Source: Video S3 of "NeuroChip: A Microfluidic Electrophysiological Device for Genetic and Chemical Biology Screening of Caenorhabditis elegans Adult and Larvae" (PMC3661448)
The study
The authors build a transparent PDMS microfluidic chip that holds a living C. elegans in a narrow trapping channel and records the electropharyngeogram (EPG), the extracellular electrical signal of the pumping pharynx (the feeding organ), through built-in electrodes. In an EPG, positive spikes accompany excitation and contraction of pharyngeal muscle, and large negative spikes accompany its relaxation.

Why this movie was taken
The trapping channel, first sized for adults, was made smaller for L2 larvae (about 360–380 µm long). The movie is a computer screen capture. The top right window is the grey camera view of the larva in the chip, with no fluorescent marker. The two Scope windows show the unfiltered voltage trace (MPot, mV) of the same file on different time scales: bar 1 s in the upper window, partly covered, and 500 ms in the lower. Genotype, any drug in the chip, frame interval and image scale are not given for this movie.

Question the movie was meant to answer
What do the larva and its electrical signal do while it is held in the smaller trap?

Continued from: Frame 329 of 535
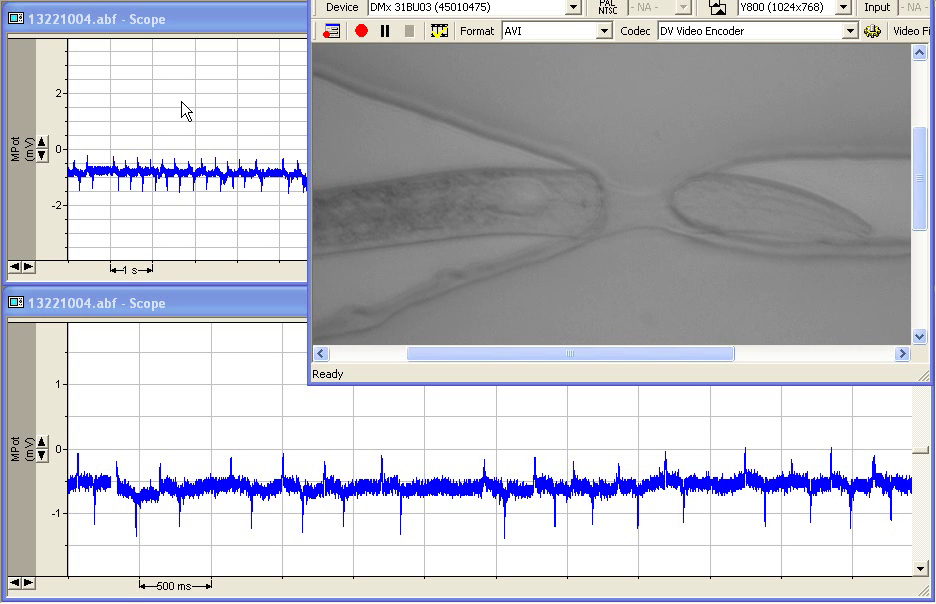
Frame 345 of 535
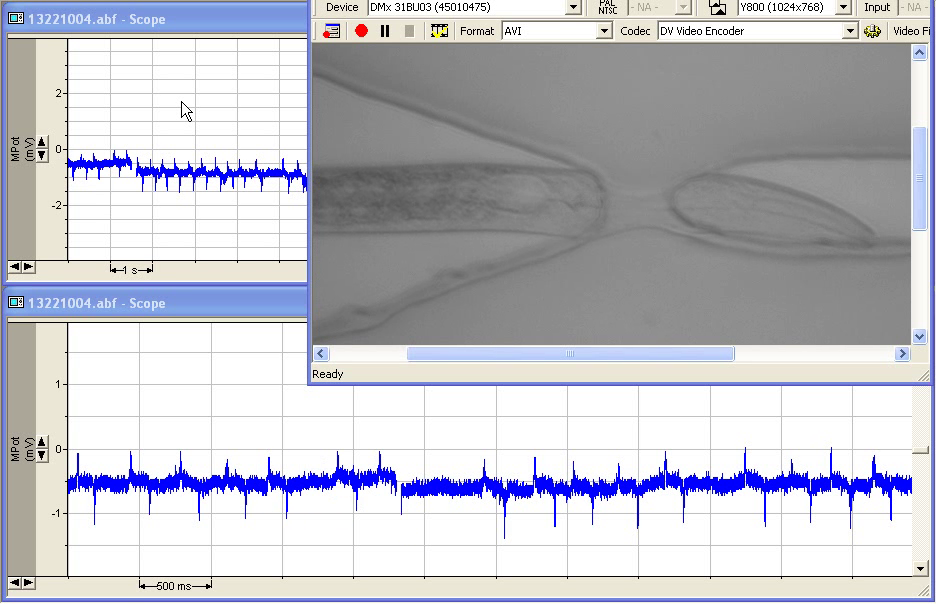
The pharynx speeds up within a run, then skips briefly. It fires six new excitation spikes in about 2 s (near 3 per second). Intervals shorten smoothly from about 0.37 to 0.29 s, stretch once to 0.48 s, then return to 0.29 s. This mirrors the smooth slowing seen earlier, so excitatory drive, probably from the MC neurons, seems to wax as well as wane. The long interval is only about 1.6 times its neighbours, too short for one missed beat in a fixed rhythm. The first five pumps relax after about 125–135 ms; the newest is about to.

The slightly lifted head tip dips back to the wall and stays bent, again without stopping feeding. Behind the trap, the trunk finishes pivoting into line with the channel in roughly the first half, while the baseline stays nearly flat. The baseline rises by about 0.1 mV only later, around the last two pumps. Trunk pivoting alone therefore does not shift it, which weakens my reseating argument; a subtler seal change or body-wall muscle current remains possible.

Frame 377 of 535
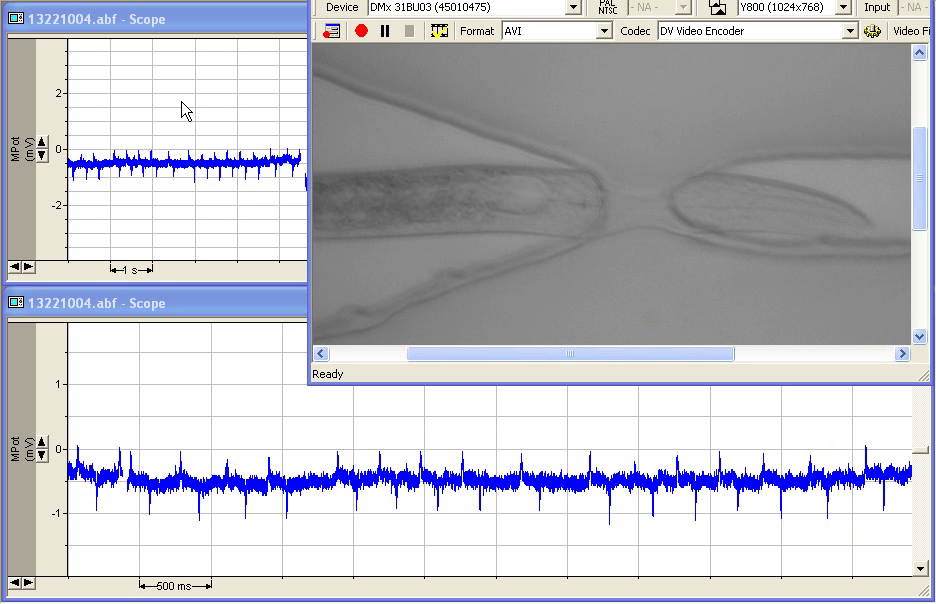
The pharynx is in its most continuous spell of feeding so far, firing 12 new excitation spikes in about 4 s (near 3 per second) with no wait longer than about 0.5 s. After two pumps at about 0.3 s spacing, intervals lengthen to 0.4 and 0.5 s, return to about 0.3 s for five more, then ease to 0.4 s before shortening again. These graded changes, rather than whole skipped beats, strengthen the idea that excitatory drive, probably from the MC neurons, rises and falls; an irregular pacemaker is still possible. The pending pump and all new ones except the latest relax after about 120–140 ms, so repolarisation stays steady.

The head tip leaves the wall about midway and stays slightly lifted without interrupting pumping. The baseline remains flat through this lift and rises by roughly 0.1–0.15 mV only in the last 0.7 s. The delay argues against the lift itself as the cause; a subtle seal change or body-wall muscle current remains possible.

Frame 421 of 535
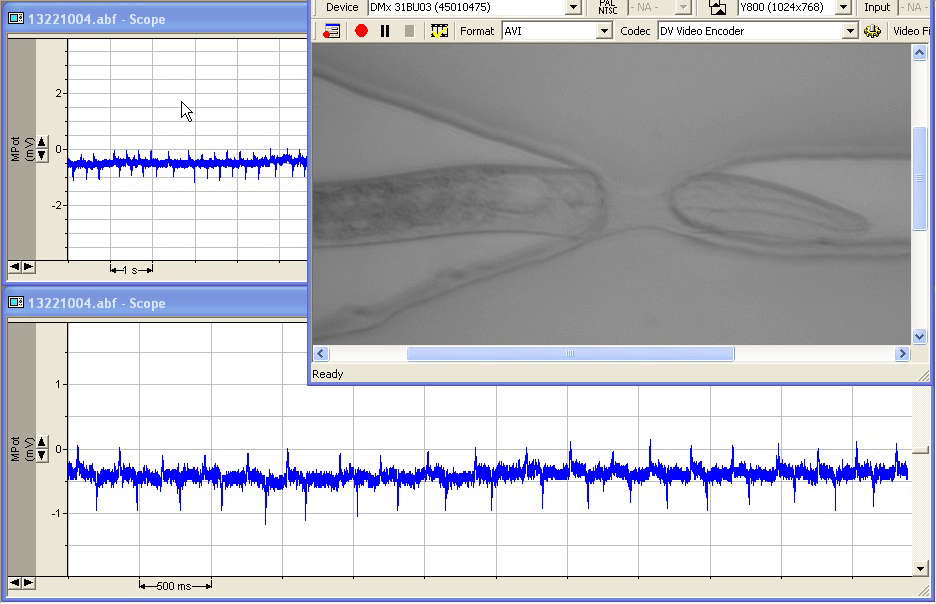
The pharynx now feeds at its fastest and most regular sustained rate in the movie. It fires about 18 new excitation spikes in roughly 5.5 s (near 3.3 per second), with no silence. Nearly all intervals are about 0.3 s, and the few that stretch reach only about 0.37 s. The within-run beat is hardly faster than before, so the gain comes from losing the lapses; excitatory drive, probably from the MC neurons, has become steadier. The pending pump and all new ones but the latest relax after about 110–130 ms.

Meanwhile the head dips to the wall, straightens, bends deeply again and partly lifts, all without a missed beat. This further weakens any link between pauses and a straight head.

The baseline first sags, then climbs by about 0.1–0.15 mV as the head goes into its second bend, and stays up. Around then the trunk begins to tilt, but an earlier trunk pivot left the baseline nearly flat, so this coincidence is weak evidence for the body reseating in the trap. Body-wall muscle current remains possible.

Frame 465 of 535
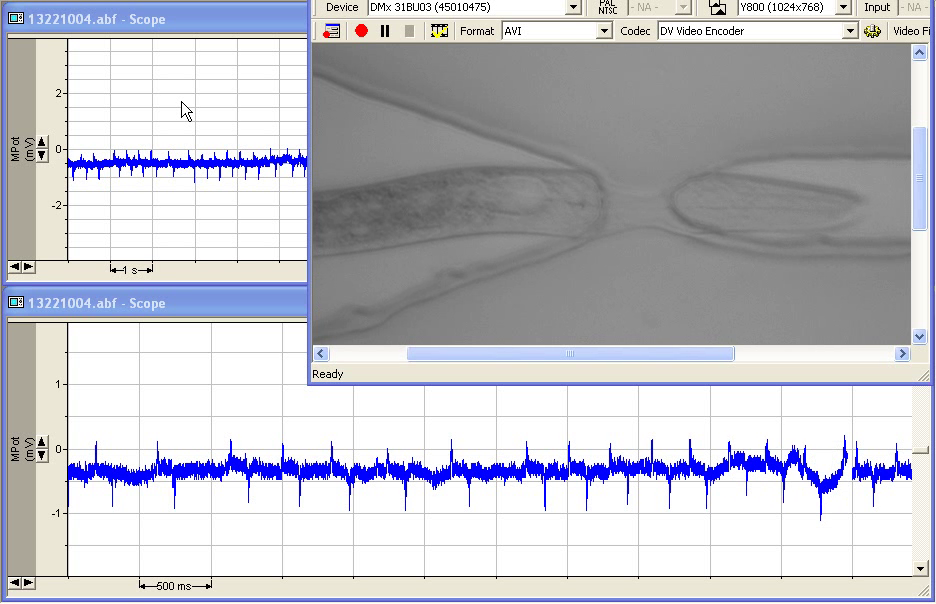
The pharynx first loosens its rhythm, then returns to fast feeding, again without a long silence. About 16 excitation spikes in roughly 5.4 s (near 3 per second) include one small spike on a baseline swing that is hard to place. Early intervals vary from about 0.33 to 0.53 s; after the last long one, spacing settles abruptly at 0.26–0.29 s. Excitatory drive, probably from the MC neurons, thus fluctuates without dropping out. Where both spikes are clear, relaxation follows after about 110–130 ms, so pump duration is steady at either pace.

The quick run begins as the head is straightening and continues through the next bend, so posture again fails to predict pacing.

As the head lifts from that bend, the baseline rises slightly, falls to about −0.6 mV and rebounds within about 1 s, the largest swing since the early one. The trunk has also been tilting, but more gradually, so abrupt strain at the seal or body-wall muscle current is the likelier cause. Pumping continues through the swing.

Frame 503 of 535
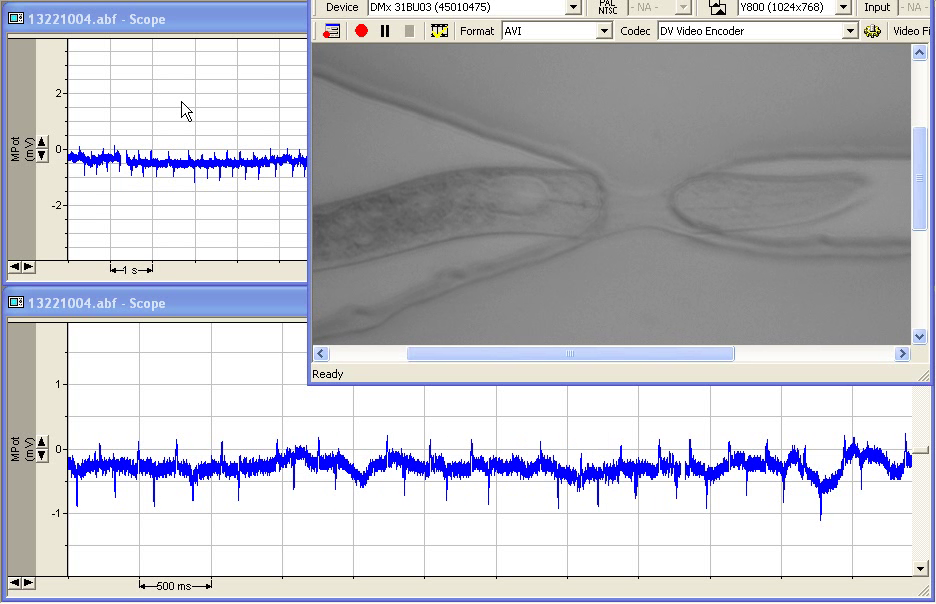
The larva adds a new movement: its head bends to the usual wall, lifts, then swings on past the channel's midline until the tip reaches the opposite wall, before easing partway back. Earlier lifts carried the tip only slightly past the midline. Head muscles on both sides thus seem able to bend it while the body is clamped, as expected if dorsal and ventral body-wall muscles contract in turn.

The pharynx keeps feeding throughout, with about 14 clear new excitation spikes in roughly 4.8 s (near 3 per second). After one wait of about 0.43 s the fast run resumes at about 0.27 s spacing, then loosens, with two waits near 0.5 s and returns to 0.3 s. Relaxation follows after about 105–125 ms, so drive, probably from the MC neurons, still varies more than repolarisation.

The baseline rises during the bend, drops by about 0.4 mV as the head swings across, and rebounds. This again pairs a large swing with lifting, favouring seal strain or body-wall muscle current. A shallower sag follows near the opposite wall.

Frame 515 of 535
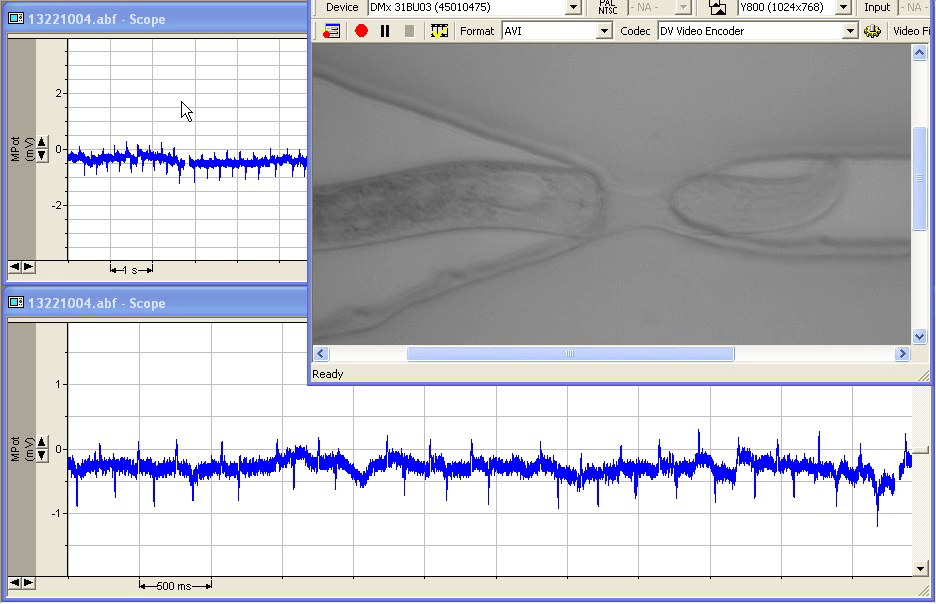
The larva now bends fully to its second side while feeding at a fast, even pace. After easing back, its head returns to the opposite wall and curls into a deep arc, with the tip against that wall and the line of the pharyngeal lumen curving along with it. This supports the idea that muscles on both sides can bend the clamped head. The pharynx fires about five new excitation spikes in 1.5 s (near 3.4 per second), spaced about 0.28 s and each relaxing after about 120 ms. Strong bending to either side therefore disturbs neither pacing nor the timing of repolarisation.

The baseline sags and steps up by about 0.2–0.3 mV as the head begins to bend, then falls around the last pump, when the head is already deeply curled. Large drops thus do not require lifting or crossing the midline, which qualifies my last note. The trunk shifts only gradually, so seal strain from the bend or body-wall muscle current remains likely. The unusually low final relaxation spike comes partly from this drop, but it is also deeper than its neighbours relative to the local baseline, about 0.7 against 0.5–0.6 mV. A change in how well the seal passes the signal, or stronger repolarisation, cannot be excluded.

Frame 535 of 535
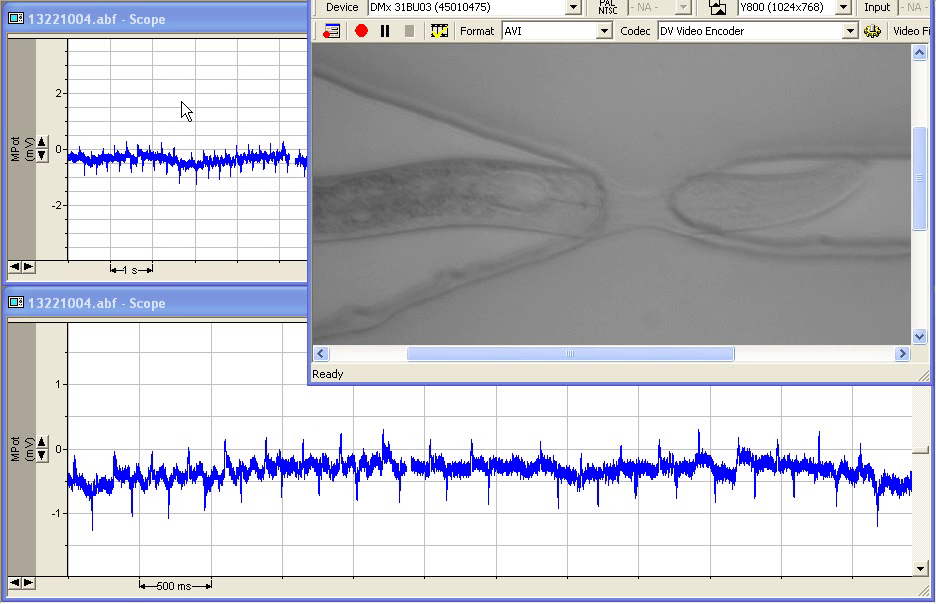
The pharynx ends the movie at its fastest pace yet, with nine new excitation spikes in about 2.5 s (near 3.6 per second). After an initial wait of about 0.4 s, they come every 0.25–0.30 s without a lapse. Each relaxes after about 105–125 ms, so excitatory drive, probably from the MC neurons, is stronger or steadier while pump duration barely changes.

The head curls most deeply at first, then uncurls quickly, extends toward the same wall and begins to bend again. The baseline climbs from about −0.55 to −0.25 mV, mostly during the uncurling, and small ripples ride between pumps; changing seal strain or body-wall muscle currents could produce both. The relaxation spikes become shallower partly because the baseline recovers, but their depth relative to it also falls, from about 0.6–0.7 to 0.45–0.55 mV. Excitation spikes do not shrink with them, so a looser seal alone does not explain this and some change in repolarisation stays possible.

Overall, the smaller trap resolves single pumps from a larva that feeds and moves while held. Feeding became less interrupted late in the movie; the cause remains unknown.

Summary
The larva's pharynx pumps by cycles of muscle excitation and relaxation. These are visible as well as recorded: between the two spikes of a pump the probable grinder jerks back behind the trap and the pharyngeal line in the head darkens. From other work, MC neurons drive rapid pumping (PMC4791602), while M3 input and EXP-2 help end each pump (PMC12002347). The frame interval is not given, but the trace scale implies about 8 frames per second, or roughly 67 s in total. Pumping ran near 3 per second at first (frames 1–25, 0–3 s), then met two silences of about 1 s (by frames 43–75, at 4–6 s). Two more came at 29–35 s (by frames 267–279). In all, 12 waits longer than 0.6 s took up about a quarter of the first 38 s; none came after frame 305. The average rate rose from 2.5 to 3.1 per second across that point, reaching 3.6 at the end.

Pumps relaxed after 105–160 ms, so starting a pump varied far more than ending it. The head repeatedly bent to one wall, then reached the opposite wall by frames 503–515 (63–64 s). Large baseline swings appeared by frames 43 and 465 (5 and 58 s). The pharynx hardly shifted in the trap during them, so hidden seal strain, movement farther back or body-wall muscle currents are likelier than slippage.

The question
The movie answers this clearly for this one larva's behaviour, but only partly for cause. While its body is clamped, the larva bends its head and keeps pumping, and paired excitation and relaxation spikes remain resolvable on nearly every cycle (frames 1, 147, 377 and 535). Pharyngeal movement follows these pairs and stops in the silences, so the pauses are real and not lost signal (frames 43 and 279). The pharynx pauses and recovers (frames 43, 75, 267 and 279), then becomes faster and less interrupted (frames 421–535). Movement does not reliably predict baseline changes or pauses.

The movie cannot tell why pacing changed, because genotype and drug are unknown. At this frame rate the camera catches only some pumps, so rate and duration come from the EPG.

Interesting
First, lapses faded while each pump shortened slightly. At short spacing, pumps lasted about 126 ms in the first 38 s and 116 ms near the end; after waits over 0.6 s they lasted about 140 ms. In other work, food and serotonin suppress waits over 0.6 s, and serotonin acts on both MC and M3 (PMC5296638), while physical restraint stops pumping (PMC5760098). The larva may therefore have recovered from being trapped, or responded to an unknown chemical. I am confident in the pattern but not the cause. Longer recordings of many larvae, with and without serotonin and with MC or M3 ablated, would test this.

Second, the baseline rose from about −0.8 to −0.3 mV, while relaxation spikes shrank from roughly 0.7 to 0.5–0.55 mV and excitation spikes only from about 0.5 to 0.45 mV. Falling seal resistance should shrink both alike, so altered repolarisation may add to it; the baseline rise itself could be electrode drift. My confidence is moderate. Repeated resistance measurements and an empty-trap control would separate these.

Third, the head used mainly one side until late, then both. This could reflect reorientation, or a search or escape response. One larva makes this weak evidence. Tracking bends in many larvae while imaging calcium in dorsal and ventral head muscles could show whether the switch is neural or mechanical.

